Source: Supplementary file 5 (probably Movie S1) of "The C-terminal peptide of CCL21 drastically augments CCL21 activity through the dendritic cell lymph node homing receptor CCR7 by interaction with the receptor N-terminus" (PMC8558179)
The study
The authors test how a free peptide copy of the C-terminal tail of CCL21, called C21TP, affects signalling through CCR7 and the migration of human dendritic cells.

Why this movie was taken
It is one of a pair of movies of dendritic cells exposed to 10 nM CCL21, one without and one with C21TP (10 µM in the matching figure). From the file order this is probably CCL21 alone, but the file has no caption or label, so the condition is not certain. The cells are mature, monocyte-derived human dendritic cells that naturally express CCR7, embedded in a 3D bovine collagen I gel in a chemotaxis slide between a source and a sink reservoir. Single panel, transmitted light, greyscale, no fluorescent marker. In the paper's stills the chemokine source is to the left. The methods give one image every 2 min for 12 h; this file has 241 frames, and no clock or scale bar is visible.

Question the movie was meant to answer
How do the dendritic cells move, in which direction if any, and what shapes do they take in this chemokine condition?

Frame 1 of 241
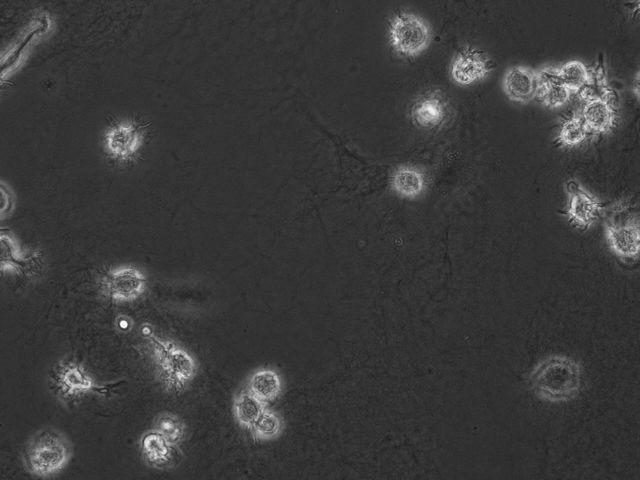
Mature human dendritic cells sit in a 3D collagen I gel, a stand-in for the tissue they cross on the way to a lymph node. In the body, CCL21 made by lymphatic vessels and lymph-node stroma binds CCR7 on these cells; Gi signalling then biases actin assembly toward the source, while myosin II contraction pulls the nucleus and rear through the fibre mesh. In 3D, dendritic cells can do this with little integrin adhesion. CCL21's basic C-terminal tail binds glycosaminoglycans and other polyanions, and the experiment asks how a free copy of that tail alters CCR7-driven migration. This movie is probably the CCL21-only arm.

At the start, the cells share no common polarity. Many are rounded and bristle with short dendrites or veils on all sides, as expected of mature cells. A few are already polarised: one near the source-side edge is stretched into a long, smooth body, another trails a branched process away from the presumed source, and a third extends a blunt protrusion. Several touch in clusters, perhaps left from culture or loading. Softly ringed cells probably lie at other depths in the gel. One still image cannot show whether the gradient has formed or which cells are moving.

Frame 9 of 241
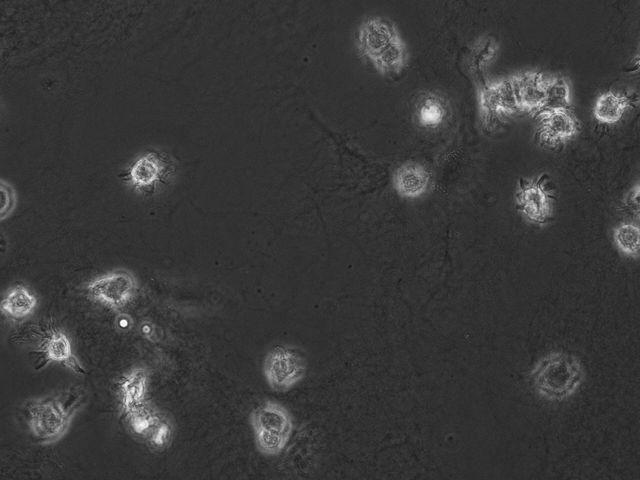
Many of the dendritic cells are already crawling, but they do not yet share a direction. One near the far side from the presumed source moves more than a body width toward it, elongating midway and then rounding up with dendrites all around. The long smooth cell leaves across the source-side edge, while an isolated spiky cell drifts slightly the other way. This repeated stretching and rounding fits cycles of actin-driven protrusion and myosin contraction, with polarity that is not yet stable. CCR7 may be biasing some cells, but these few tracks could also be random migration, and the gradient may still be forming.

The clusters are dynamic: the large group pulls apart and regroups somewhat closer to the source, one cell separates from the trio, and another crawls up against a neighbouring pair. Contacts are therefore at least partly reversible. Several smooth, round cells hardly move, so they may be unpolarised, trapped or unhealthy; the moving neighbours argue against simple gel drift.

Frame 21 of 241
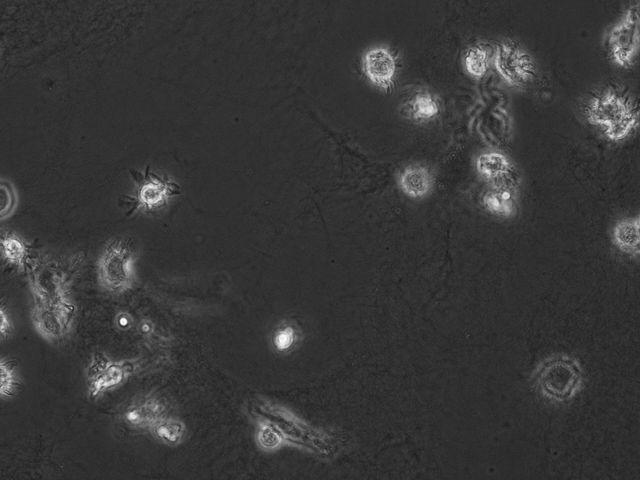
Over these 24 minutes the dendritic cells stay highly motile but not persistent: they repolarise often, and no shared drift toward the presumed source emerges. The cell on the far side that earlier advanced first slips back, then resumes and gains roughly a body width as its dendrites give way to a lobed, compact body. Meanwhile the cell nearest the upper edge wanders off and returns almost to its start, one source-side cell travels across the presumed gradient, and another enters from the source side. This weakens the case for strong CCR7 guidance so far. The gradient may still be shallow, or basal actomyosin cycling may dominate.

The large cluster breaks up. One cell leaves and meets the advancing cell, while another joins a neighbour and the pair edges away from the source. Partner exchange suggests weak, transient adhesion. In the lower pair, one cell stretches into a long body beside its round partner, probably squeezing along collagen. The same smooth, ringed cells remain parked.

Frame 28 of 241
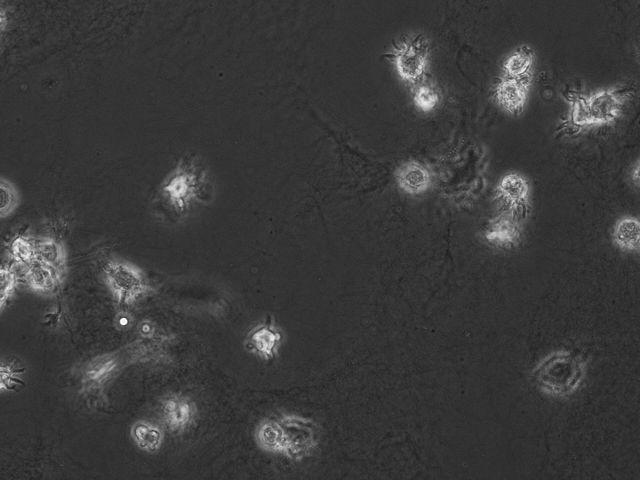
The dendritic cells keep shuttling and exchanging contacts over these 14 minutes, still without common guidance toward the presumed source. The isolated spiky cell moves about half a body width away from it, folding most of its radial dendrites into a lopsided, veiled body. The compact cell in mid-gel edges the other way while putting out short protrusions. So one cell loses radial symmetry as another begins probing, as expected if actin polarity is set largely cell by cell.

Contacts have mixed fates. The uppermost cell crawls onto a bright neighbour, curves around it and stays attached, while three source-side cells gather into a tight cluster. One lower pair pivots and then separates in opposite directions. Such meetings may be chance, local attraction or weak adhesion. The long cell beside its round partner shortens, re-extends and shortens again without leaving, probably cycling between protrusion and contraction. Near the far-side group, a deeper or shallower cell travels across the gradient with folding, veil-like margins.

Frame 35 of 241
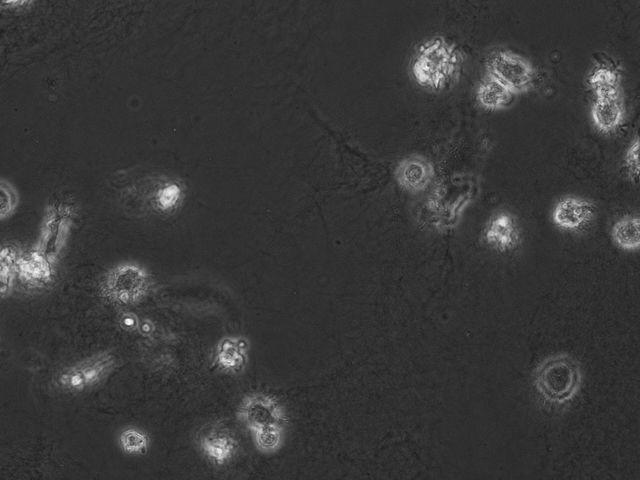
Dendritic cell pairs now show that contact here is dynamic and sometimes persistent: partners slide around each other as often as they part. The two far-side pairs nearest the upper edge pivot, partly overlap and stay together, while the uppermost pair packs into one ruffled body. The long lower cell shortens, swings around its stationary round partner and re-extends on another side. Such sliding fits weak, mobile adhesion, although overlap in depth could exaggerate contact. Another far-side pair stretches and splits, one cell moving away from the presumed source while its partner stays.

Guidance remains unconvincing. The mid-gel cell keeps moving toward the source by about a body width, lobed throughout, and a source-side cell exits that way, yet a lower cell travels about as far in the opposite direction. A streaked, elongated cell abruptly shortens into a rod, probably by actomyosin contraction.

The large ringed far-side cell stays put but alternates between angular and round, so "parked" need not mean inactive or unhealthy.

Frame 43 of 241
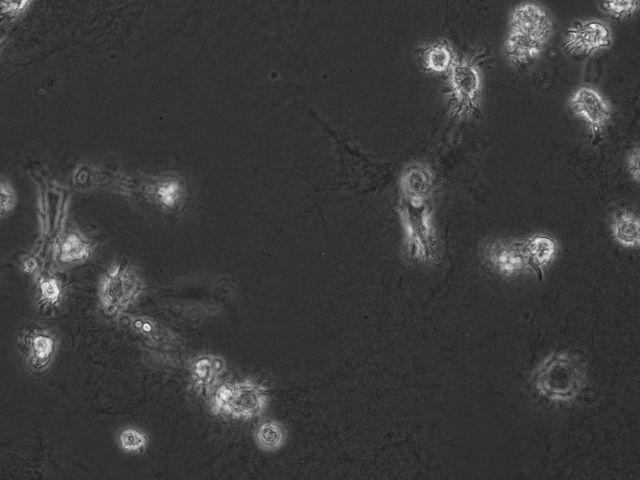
The dendritic cells keep changing polarity and partners within minutes, with only a hint of movement toward the presumed source. The far-side cell that had just left its partner shows the cycle best: it fans out radial dendrites, stretches with protrusions at both ends, then retracts most of them into a compact body with one thin rear process. It gains a little under a body width toward the source and comes back against that partner, which has stalled. Competing actin fronts probably gave way to one dominant axis, with myosin contraction retracting the rest. The former rod-shaped cell also moves sourceward and the mid-gel cell edges that way, but the upper far-side cells move mostly across the gradient or slightly away.

The veiled cell rounds up against its ringed neighbour, then elongates across the gradient while that neighbour stays. Two upper pairs join briefly as a chain and separate; the neighbouring pair splits. The lower cell finally leaves its round partner and meets an approaching cell, further supporting weak, reversible adhesion.

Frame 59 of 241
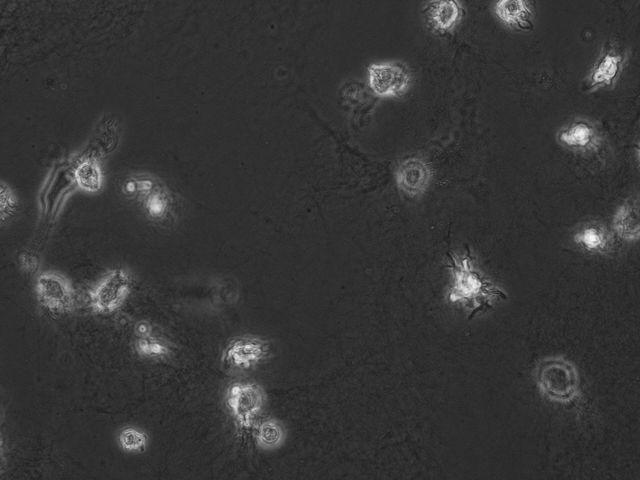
The dendritic cells begin to show longer sourceward runs, but neighbours still choose opposite directions. One upper cell folds its dendrites, spreads into a broad, ruffled body and moves about two compact body widths toward the presumed source, then contracts with a veil extended ahead. Probably a broad actin front advanced first and myosin drew the body in behind it. Its former partner instead crosses the gradient.

The dendrite-bearing far-side cell slides past its rejoined partner and continues sourceward until it packs with the veiled cell into one bristling clump. That partner, which had advanced sourceward early on, reverses by about two body widths. Since these neighbours presumably sense similar CCL21, their split suggests that internal polarity or cell contact still outweighs any CCR7 bias.

One source-side cell exits toward the source, but the lower group bunches and separates slightly farther from it, with one member again beside the round cell. The ringed cells stay put.

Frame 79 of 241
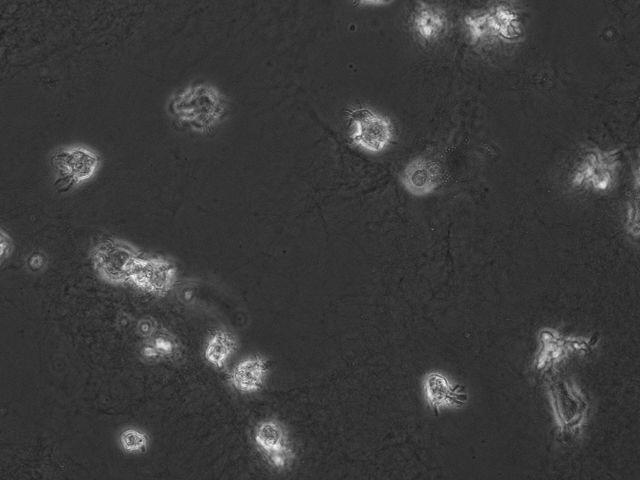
The dendritic cells still make directional runs without holding a common course. The far-side cell nearest the upper edge runs about three body widths toward the presumed source and meets another cell, but the previous long sourceward runner rounds up, bristles, then crosses the gradient toward a stationary ringed cell. Polarity therefore seems to be lost and rebuilt between runs, leaving any CCR7 bias weak.

A streaked, greatly elongated source-side cell, slightly out of focus, draws its body away from the source while its tail stays pinned at a round knob. The tail thins to a thread over about 16 minutes and is gone within the next 2; the body spreads into a broad, ruffled veil, a compact cell riding on it peels off sourceward, and the knob stays where it was as a small round body. Myosin probably pulled on the rear until the anchored tail parted, leaving a shed piece of the cell.

The bristling clump separates in opposite directions. The large ringed far-side cell beside it stretches across the gradient and shifts, so it was resting rather than trapped. Source-side partners slide over each other, a bright cell joins them, and a lower cell swings around the immobile round one, as mobile adhesion would allow.

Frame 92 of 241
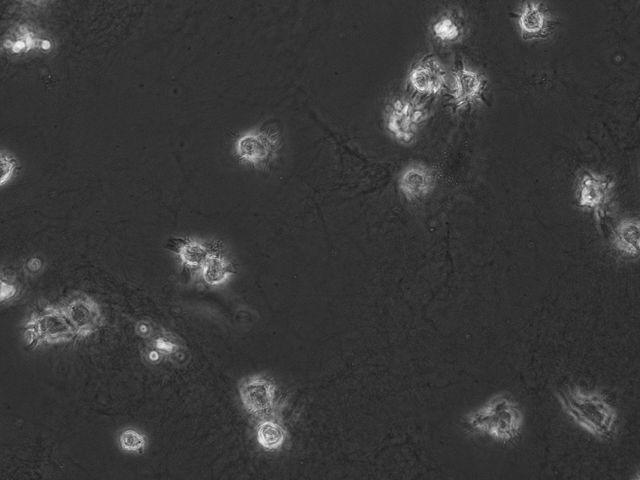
Dendritic cell contacts now look selective in their outcome: some neighbours part within minutes, while others move as a unit. The source-side clump strings out into three cells. One slips off away from the presumed source and joins a cell that crosses the gradient to meet it, while the other two travel over a body width sourceward, pivoting but staying joined. Mobile adhesion could couple such a pair, or both cells may be using the same path through the collagen.

Sourceward movement is seen in several cells here. One cell reaches the source-side edge, a lobed newcomer follows the same way, and the branched lower far-side cell draws in its processes, narrows to a rod, then spreads into a ruffled body well nearer the source. Yet the once-streaked cell, free of its tail, ends over a body width farther from the source, and another cell leaves across the gradient, so any CCR7 bias remains weak.

Several upper cells gather loosely after the earlier long sourceward runner slides past its ringed neighbour to reach them. Another cell settles beside the immobile round one.

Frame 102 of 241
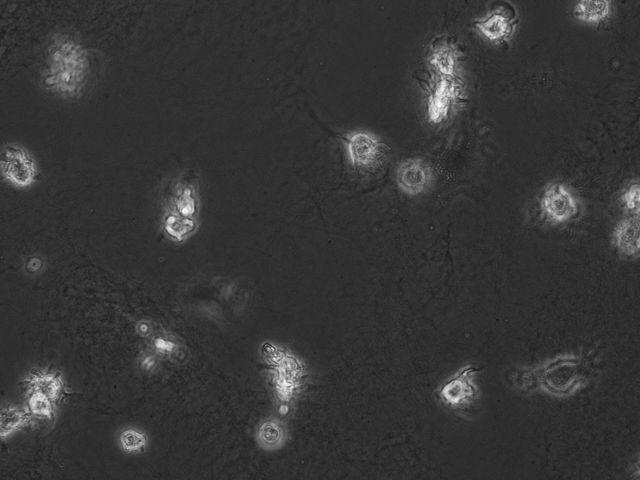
Sourceward movement does not build over these 20 minutes. The dendritic cells split their headings by neighbourhood, still without strong CCR7 guidance. The once-streaked cell now travels about three body widths farther from the presumed source, at first elongated and later compact, until it nears a ringed cell. Two cells near the upper edge and a lobed source-side cell also head away, while three lower and outer far-side cells gain roughly a body width sourceward. Internal polarity therefore persists long enough to carry a cell the wrong way, which a shallow gradient could allow.

Contacts outlast turns. One source-side pair crosses the gradient while pivoting, its dendrites collapsing within minutes into two smooth bodies, probably a shift from protrusion to cortical contraction. Another pair moves the opposite way, stretches into a chain and regroups without parting, so mobile adhesion looks likelier than chance. The upper cluster repacks into a column. Beside the immobile round cell, its partner pulls clear, and a second cell that had lain against the round one stretches into a narrow, beaded column and follows it, probably squeezing along the same path through the collagen.

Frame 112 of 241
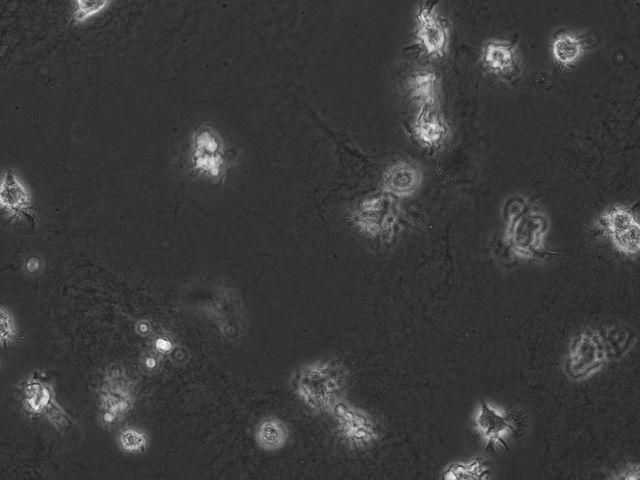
The dendritic cells keep migrating, but mostly across the presumed gradient or in split directions, so guidance by CCR7 still looks weak. One far-side cell unfolds from a bristly round shape into broad, folded veils and gains nearly a body width sourceward, probably through widespread actin assembly. A lower cell instead goes from compact to spiky while moving away from the source.

The once-streaked cell flattens its side against the ringed cell, slides around it and spreads ruffles beyond, while the ringed cell barely shifts. The dark streak behind it stays after it leaves, so it is probably matrix rather than a trailing process.

The upper column bunches, breaks and restacks as a chain, and the source-side pair crosses the gradient without parting. The two cells that left the immobile round cell stay linked and move about a body width away from the source. The lower source-side group disperses: one cell stays, one moves away from the source, and another exits across the gradient.

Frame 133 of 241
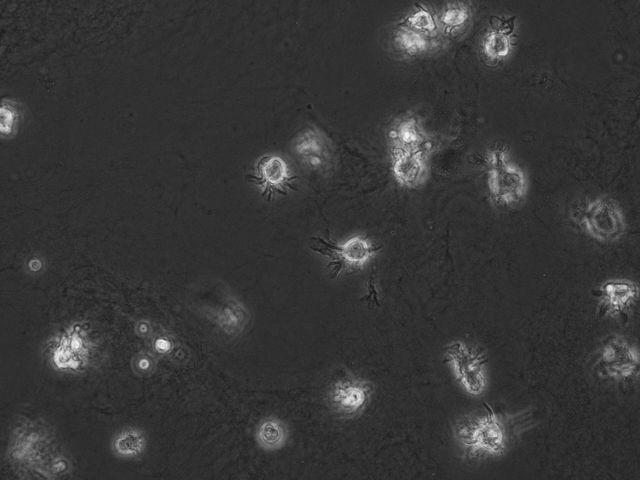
The dendritic cells still make and break contacts faster than they agree on a heading, so CCR7 guidance stays weak. The source-side pair, which had stayed together through several turns, separates, rejoins and separates again while both partners travel roughly two body widths or more away from the presumed source. One elongates and then blurs, probably changing depth. Their coupling is therefore reversible, and a shared path could explain much of it.

Encounters on the far side also redirect cells: a bright cell moves sourceward, touches the large veiled cell, then turns back. The veiled cell gathers its folds into a smooth elongated body and moves across the gradient, probably as one actin front dominates, before becoming compact. Below, the two linked cells part; one later meets a newcomer from the lower edge, and they too separate within minutes.

The once-streaked cell leaves its ringed neighbour and rounds up, then fans dendrites mainly sourceward without yet gaining ground that way. The immobile round cell and small round bodies stay fixed, arguing against gel drift.

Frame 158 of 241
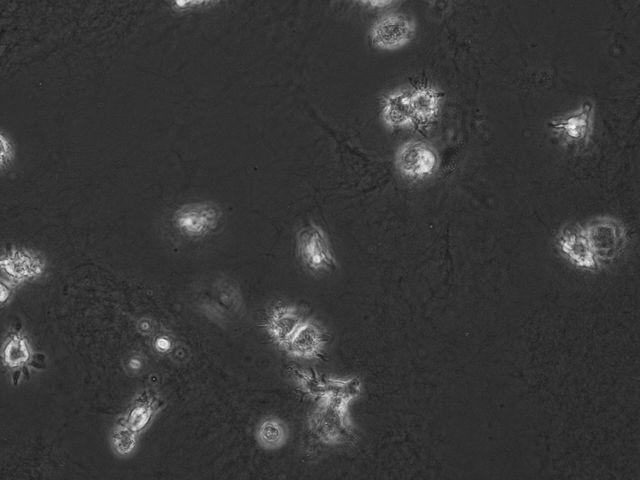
The dendritic cells now make their clearest stretched crawls, with several sourceward gains, but CCR7 guidance is still not shared. The once-streaked cell keeps fanning and hooking its processes for about 16 minutes, then elongates within about 10 into a smooth body with a bulb-ended trailing process. It travels mainly across the gradient and slightly sourceward, meets a lower cell and shortens beside it into a bristly pair.

Nearby, probably two lower far-side cells advance three or more body widths sourceward together. Their two long, blunt processes diverge behind a shared ruffled front, then shorten as the bodies bunch up. Actin-driven advance with delayed, myosin-driven rear retraction would explain both sequences; matrix snagging could lengthen the tails.

An upper mid-gel cell gains about two body widths sourceward while its neighbour crosses the gradient, and the veiled far-side cell appears to move away from the source to join a ringed cell. These split headings keep any bias weak. The immobile round cell stays put.

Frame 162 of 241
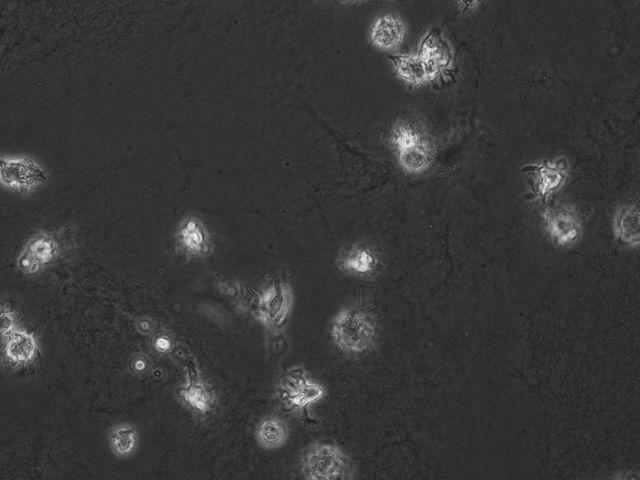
The dendritic cells break several contacts almost at once and leave in different directions, so these contacts look brief and weak, and shared guidance by CCR7 is still not evident. In the mid-gel bristly pair, one partner peels off sourceward within a frame or two. It then stretches into a wedge with blurred processes and nearly stalls. One process lies across the gradient; another seems to point to the source, but it overlaps an out-of-focus structure that was there already. Two actin fronts may be competing, with part of the cell at another depth. Its partner rounds up and drifts away from the source. The two lower cells behind them also part: one contracts into a compact body with dendrites mostly sourceward and gains little ground, while the other crosses the gradient.

A lower source-side cell leaves its round partner and heads away from the source, and two cells near the source edge also move inward. On the far side, the bright cell leaves the ringed cell, which itself shifts away from the source, and meets a spiky cell crossing the gradient. The immobile round cell stays fixed, so gel drift does not explain this.

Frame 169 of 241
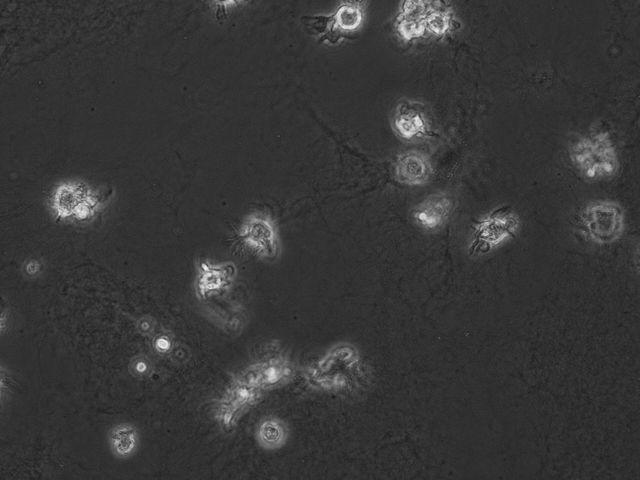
The dendritic cells keep assembling and dissolving contacts from opposing headings, so CCR7 guidance still looks weak. In the lower mid-gel, one cell moves about a body width toward the presumed source after brushing the wedge-shaped cell's former partner, now veiled, as it comes across the gradient. It meets another cell crawling away from the source, and within minutes the two form a curved chain.

The wedge-shaped cell settles on one axis, but not toward the source. It moves about two body widths across the gradient, dendrites leading and a long smooth process trailing; the process shortens within about 2 minutes, probably by myosin-driven retraction. A bright mid-gel neighbour travels as far away from the source.

On the far side, the bright cell touches the spiky cell, then turns back past the ringed cell, which now shifts sourceward. The spiky cell shortens its dendrites, re-extends them and gains about a body width and a half sourceward. Near the source edge, two cells join and move inward, uncovering the small round body left when the streaked cell's tail parted, which has not moved.

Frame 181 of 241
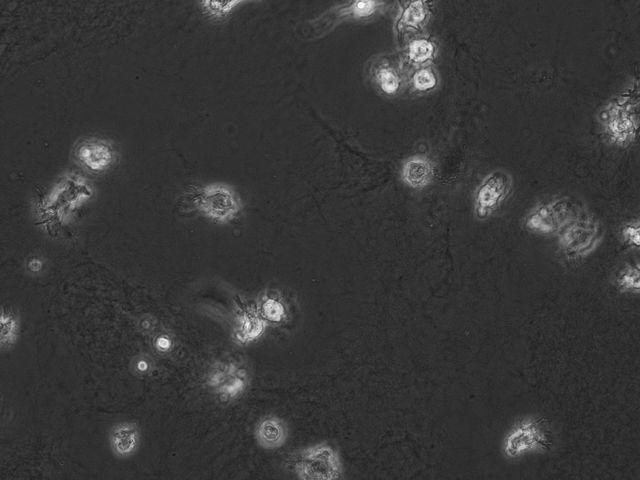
The dendritic cells keep polarising individually without sharing a heading over these 24 minutes, so CCR7 guidance still looks weak. An upper mid-gel cell shows the clearest cycle: it fans dendrites toward the presumed source while drawing out a long rear process, then bends and withdraws that process as its body compacts. It gains about a body width sourceward and nearly as much across the gradient, probably by actin protrusion in front followed by myosin-driven retraction behind.

Its lower neighbour goes the other way, away from the source, and meets a cell from the curved chain, which had come apart within about 4 minutes. One source-edge cell enters, then turns back.

Contacts remain reversible. The source-side pair separates, rejoins and restacks, while the bright and spiky far-side cells overlap and then part, with one joining another cell. The upper cells string out and gather a neighbour into a four-cell group. The veiled cell slips past the immobile round cell, which stays fixed.

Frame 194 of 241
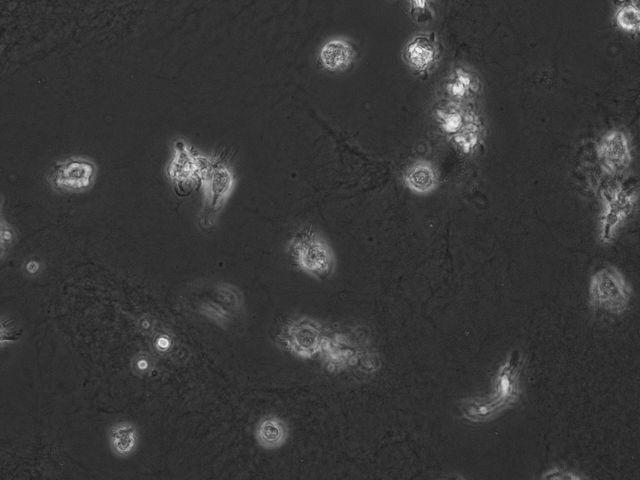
The dendritic cells can hold one axis for several minutes, but the axes still do not align with the presumed gradient, so CCR7 guidance remains unconvincing. One cell enters from the upper edge and runs about four body widths across the gradient with a knob trailing behind it, probably a myosin-rich rear. The upper mid-gel cell, whose dendrites had faced the source, barely advances. It turns roughly a quarter circle, draws out a tail and re-forms its dendrites toward the newcomer until they meet. This could be local attraction or chance.

The source-side pair parts, and one partner exits sourceward while the other follows only slightly. On the far side, the veiled cell and its bright partner move away from the source and separate; the partner then reaches another cell. The mid-gel clump exchanges members: a cell joins from its source side as another leaves across the gradient. Lower down, a bristly cell stretches into a hooked body within about 4 minutes, perhaps bending around fibres or between two competing fronts. The immobile round cell stays fixed.

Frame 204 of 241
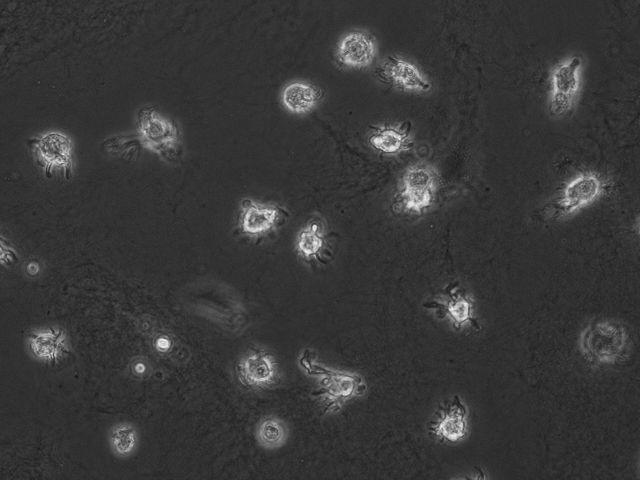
The dendritic cells on the upper far side now show the most consistent sourceward movement so far, though CCR7 guidance remains uncertain. Two neighbours near the upper edge, a cell from the far corner and one member of the outer pair each gain about one to two body widths. The upper cluster also dissolves: two members peel off sourceward, while the third slides past the stationary ringed cell. A weak CCL21 bias could explain this, as could dispersal by chance.

Elsewhere headings still differ. The newcomer and the upper mid-gel cell overlap briefly and part in opposite directions, weakening the case for lasting attraction. One cell enters from the source edge and moves inward.

The hooked cell contracts within about 4 minutes, then runs mainly across the gradient. In the lower mid-gel, another first moves away from the source, extends a long dendrite back sourceward, and its body follows by about a body width within 4 minutes, probably through actin-driven protrusion followed by myosin contraction. The immobile round cell stays fixed.

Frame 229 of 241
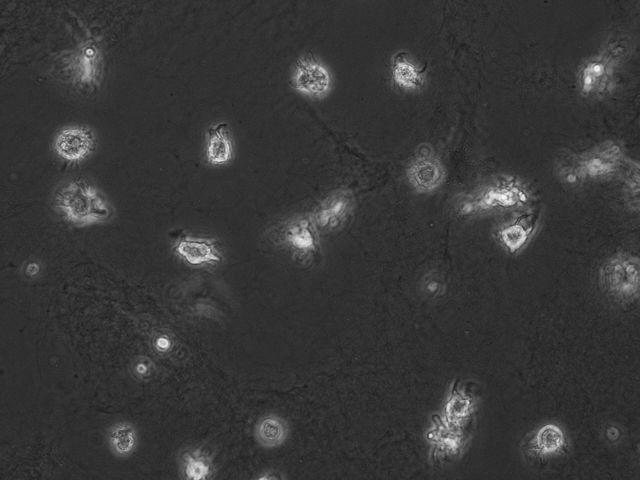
The sourceward advance among the upper dendritic cells now fragments, so CCR7 guidance is still uncertain. One upper cell moves over a body width toward the presumed source and then stalls; another first crosses the gradient, then ends about two body widths closer. A third holds its place, one turns back to the ringed cell, and two far-side neighbours end slightly farther away. Of two nearby mid-gel cells, one heads sourceward and the other away, and a source-edge cell again enters and travels inward.

In the lower mid-gel, one cell leaves its partner, flares into a star with several thin arms and, within about 8 minutes, becomes a compact body with a short sourceward dendrite. Competing actin fronts probably collapsed under cortical myosin contraction. It then apparently joins a bright neighbour.

Two cells seem to leave pieces behind. One withdraws a blurred process whose tip stays as a small round body. A far-side cell moves sourceward, joined by a long neck to a ringed mass, arches, then rounds up; the mass shrinks to a small fixed body. It was perhaps a swollen rear that emptied forward before parting. The lower pair separates: one cell runs sourceward, while the other slides over the immobile round cell and leaves across the lower edge.

